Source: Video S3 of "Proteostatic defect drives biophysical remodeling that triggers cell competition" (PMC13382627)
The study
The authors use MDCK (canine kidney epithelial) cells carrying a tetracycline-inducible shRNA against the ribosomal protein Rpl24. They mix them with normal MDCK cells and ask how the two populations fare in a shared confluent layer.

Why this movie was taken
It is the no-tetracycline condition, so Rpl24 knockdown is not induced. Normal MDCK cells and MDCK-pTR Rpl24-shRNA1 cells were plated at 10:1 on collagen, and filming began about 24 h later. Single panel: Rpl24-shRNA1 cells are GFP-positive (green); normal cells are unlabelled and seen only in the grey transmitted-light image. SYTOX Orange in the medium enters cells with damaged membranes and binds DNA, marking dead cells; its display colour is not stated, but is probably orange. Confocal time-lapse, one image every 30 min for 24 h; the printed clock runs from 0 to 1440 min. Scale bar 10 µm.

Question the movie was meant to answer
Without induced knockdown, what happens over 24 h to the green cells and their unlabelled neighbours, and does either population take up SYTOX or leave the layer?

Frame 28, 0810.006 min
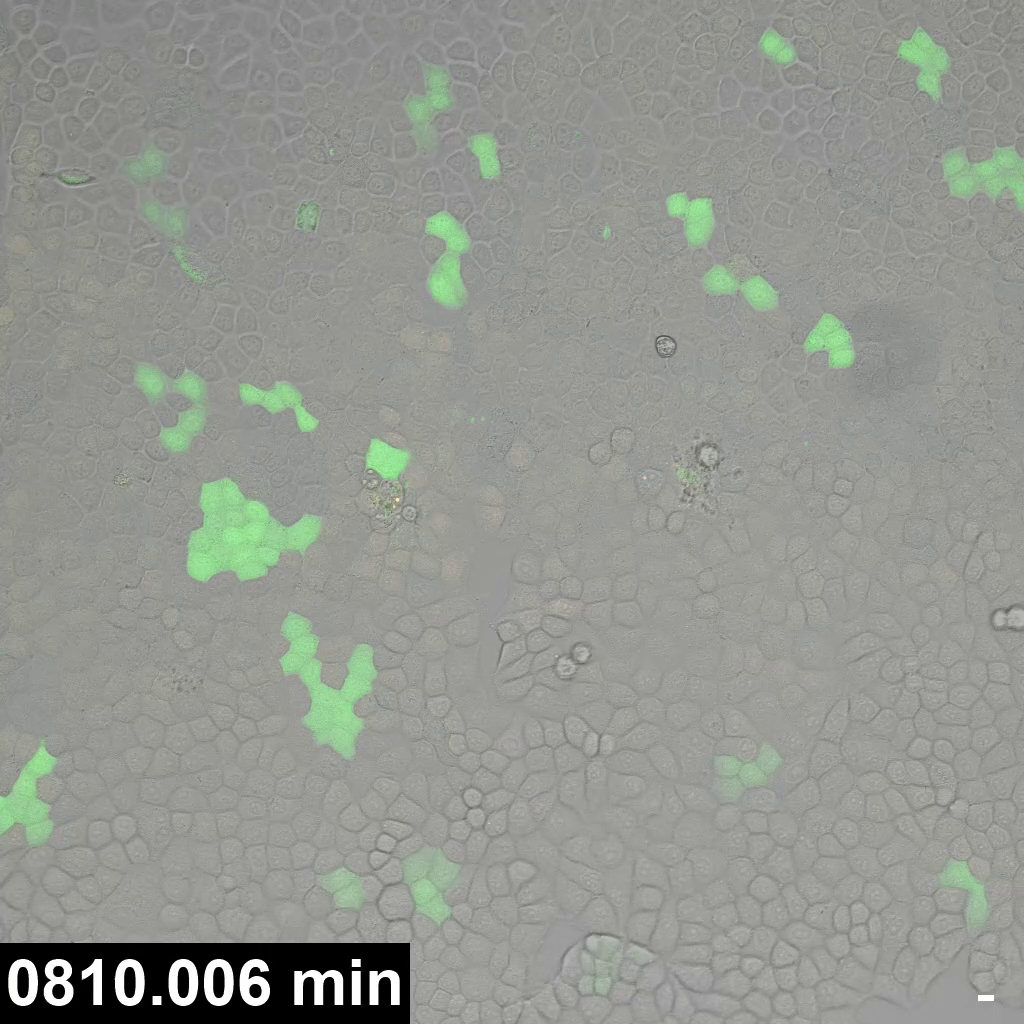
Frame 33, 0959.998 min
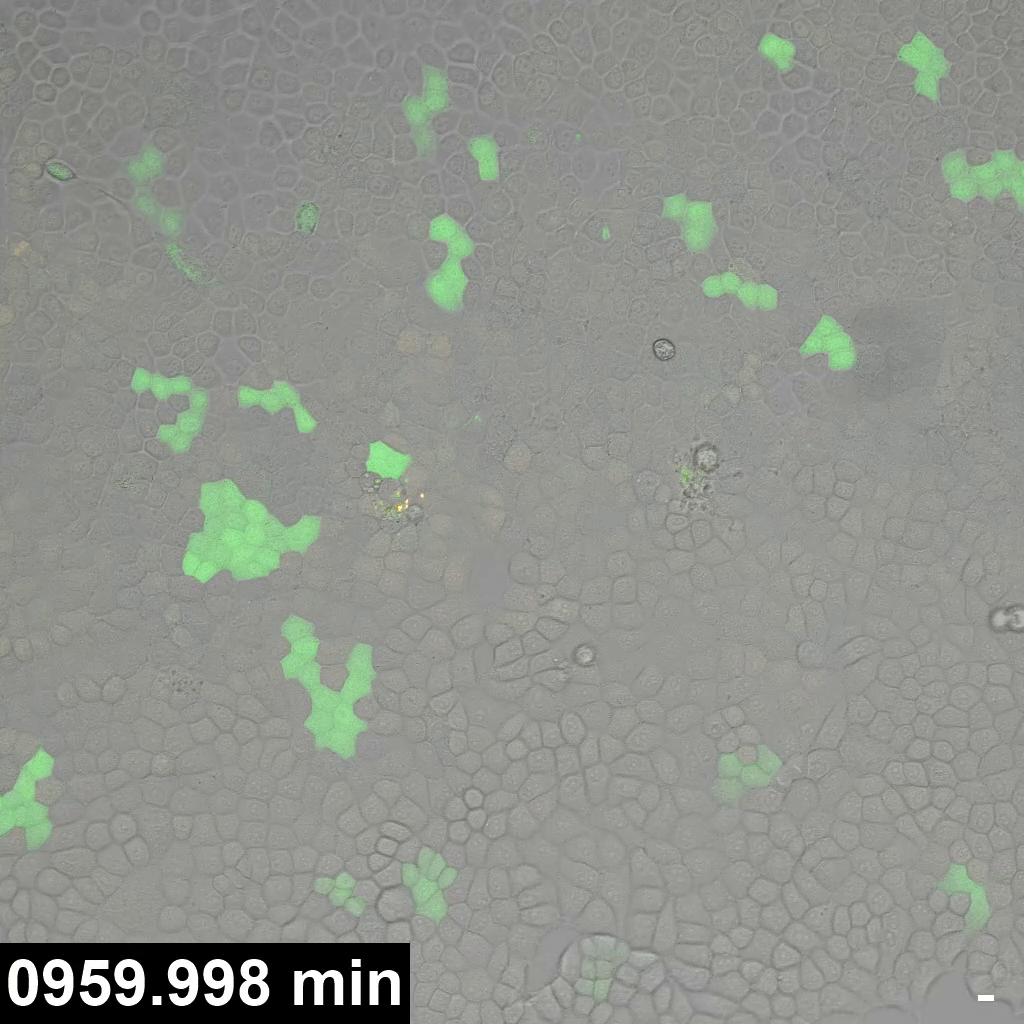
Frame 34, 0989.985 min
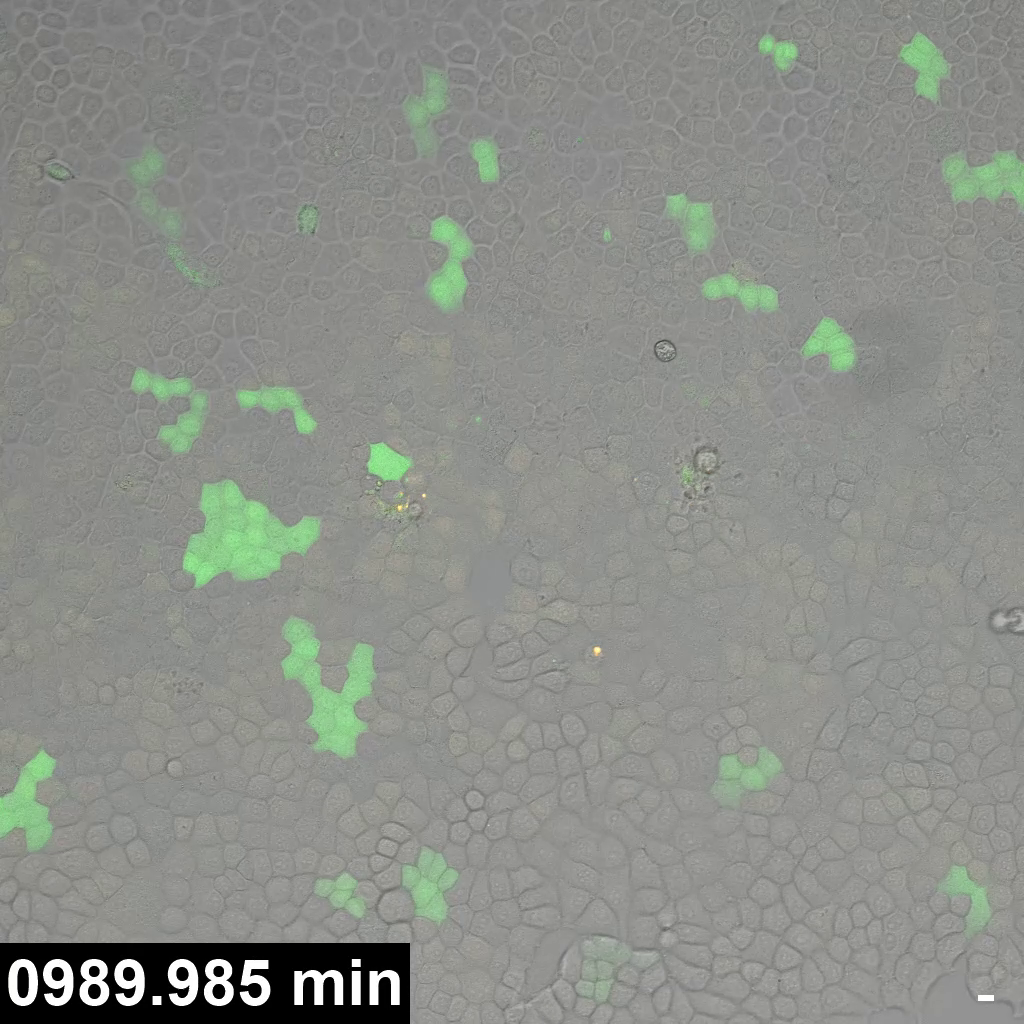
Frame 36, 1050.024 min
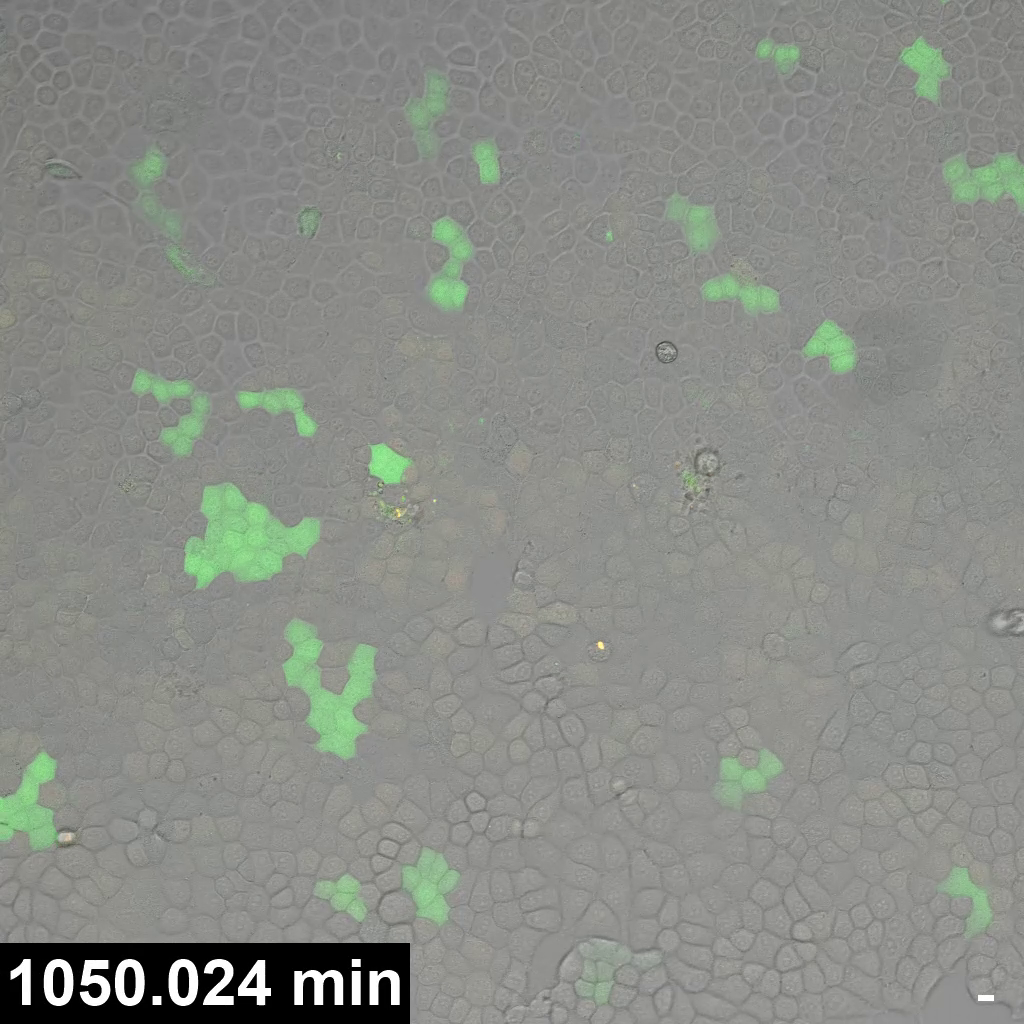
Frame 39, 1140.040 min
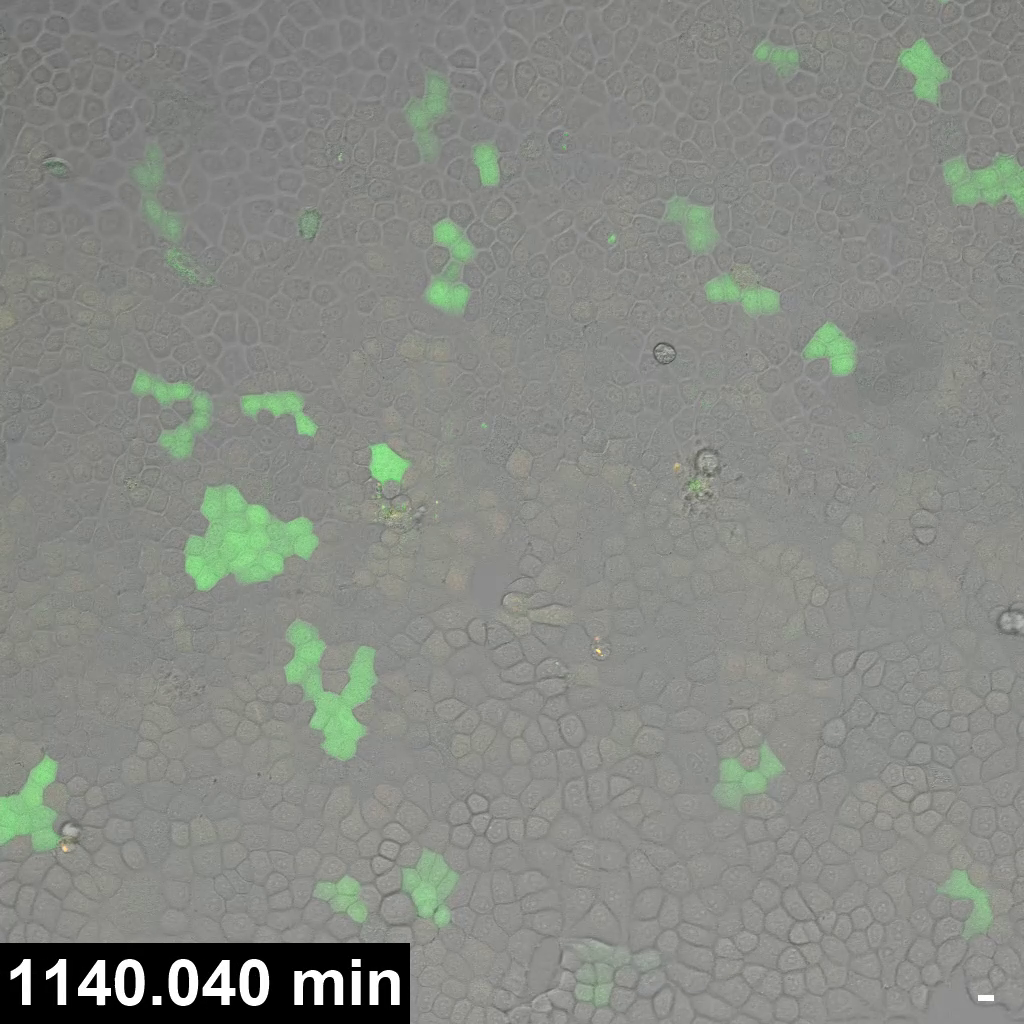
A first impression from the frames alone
Living, dividing normal cells carry a cell-by-cell SYTOX-like tint, and late in the movie their mitotic chromosomes are marked. Seen: whole unlabelled cells become faintly tinted beside untinted neighbours, and the tint becomes more evident through the movie. A tinted plate-like figure appears at frame 47, and parallel bars appear at frame 49 in cells that look alive. Known: SYTOX dyes are treated as membrane-impermeant. Inference: some viable cells admit or retain small amounts of dye, and condensed mitotic chromatin then reveals it. Cell-to-cell variation in uptake, transient membrane damage or efflux could explain the patchiness. Dye load might affect viability late in filming. Autofluorescence and a tilted focal plane are serious alternatives for the diffuse tint, less so for the plates and bars.

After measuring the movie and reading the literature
"Dead-cell" dye marks chromosomes of some dividing cells
In day-long films, some healthy-looking kidney cells pick up a faint colour, and in about 32 hand-picked divisions the chromosomes glowed like the dye meant to mark only dead cells; daughters that were followed stayed in the layer.

What cannot be settled comes first. There is no dye-free film, raw SYTOX channel or efflux test, so whether the faint tint is all dye, and how dye would enter, remain untested.

The study treats SYTOX Orange as a mark of damaged membranes. In this uninduced film the layer begins almost neutral, then shows cell-sized patches of yellow-orange tint. The tint rises early and is flat after frame 25 (99th percentile 6.9 to 7.0), contrary to the first reader's steady increase.

The strongest evidence is chromosome shape. At frame 47 unlabelled cells show orange plates and an anaphase pair; at frame 49 two bars lie within one cell. Others occur from frame 22. Of 13 events picked by eye, 12 stand; one was a dying cell. Video S2 gave 20 picks, some very clear. Five lineages, three in S2 and two in S3, were followed for 7-12 h: daughters stayed in the layer and did not turn bright. The frame-49 event has no later frame, and the remaining events were not all followed.

Those events were chosen by colour. When I picked S2 divisions in grey only, 0 of 14 early and 6 of 17 late ones exceeded the colour threshold (p=0.021). This supports colour appearing with time. It does not show that mitosis itself brightens the typical cell: late medians were 4.98 before, 5.66 during and 5.13 after, and only two of the 17 clearly rose and fell. Eleven of 17 were not above threshold. Chromosome marking is therefore a property of some dividing cells.

Picked mitoses usually arose where tint was already high, but three did not, and one daughter pair in this film became almost untinted. Autofluorescence may contribute to the tint, since red and green rise together. Focus tilt explains only the large-scale patch.

I conclude that some living MDCK cells probably admit small amounts of SYTOX Orange, seen on their mitotic chromosomes (about 85%). The paper text and Figure 1 do not mention it; Figures 2-4 were not opened. Dead-cell peaks in S3 reach about 70-119, against 11-37 for marked mitoses, so a high threshold would separate most of them, although some dead fragments are dimmer.

The nearest paper opened shows TO-PRO dyes entering living cells over 24 h and being expelled by P-glycoprotein. What remains new is this dye, this cell layer and the coloured mitoses. Uneven efflux is only an analogy here. It is a new case of a known kind.

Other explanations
1. Transient membrane wounding or light damage admits dye, then reseals (about 25% as contributor). For: repeated laser exposure; PMC5574961 shows viable cells can hold SYTOX Green after poration. Against: tint looks gradual and widespread. No per-cell uptake trace was made, so not excluded.
2. Autofluorescence or green bleed-through for the diffuse tint (about 35% as contributor). For: red and green correlate at 0.62-0.83; cytoplasm often yellow-green. Against as full account: orange plates and bars.
3. Tilted focus: explains the field-scale patch, possibly fading tint in daughters; does not explain single-frame chromosome shapes (under 5% for these).
4. Dying cells misread as mitosis: true for 1 of 13 S3 picks. Contradicted for the five followed lineages; not individually excluded for every other pick.
5. Compression or display artefact: under 3% for the clearest bars, recurring in two fields; higher for faint tint.

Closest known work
Nearest: PMC9503576 (opened). TO-PRO-1 and TO-PRO-3, treated as impermeant, accumulate over 24 h in living human cells, level off at about 16 h in PLB-985, show no toxicity, and are kept out by ABCB1/P-gp. Same: viability dyes at sub-micromolar dose entering live cells over hours. Differs: other dye, no MDCK, no time-lapse mitosis; live cells showed organelle, not concentrated nuclear, staining. Left as new: SYTOX Orange, an MDCK layer, and coloured mitotic figures.
PMC5574961 (opened): SYTOX Green in viable cells after forced ultrasound poration.
PMC2442066 (opened): SYTOX Orange selective for dead plant cells over minutes; runs against general leakiness but far shorter.
PMC3599614 (opened): SYTO 13 and Hoechst; passages read do not report this.
PMC3142157 (opened): keyword search found no SYTOX.

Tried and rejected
Frame-36 object counted as a mitosis: it is a death, though the 13-event medians in a check still include it. Object near (595,645), frames 34-38: dead or extruded cell. Label brightness rising with time: not significant (rho 0.33, p=0.28 in S3; 0.40, p=0.08 in S2). Tint rising after frame 25: not supported. Mitosis-specific rise in grey-picked divisions: not supported by medians. Dye in GFP cells: S3 median red excess 1, 2, 1, 1, 1, no lasting rise but insensitive under bright green; S2 means rise, probably from debris. Checks returned nothing; a check replaced them.

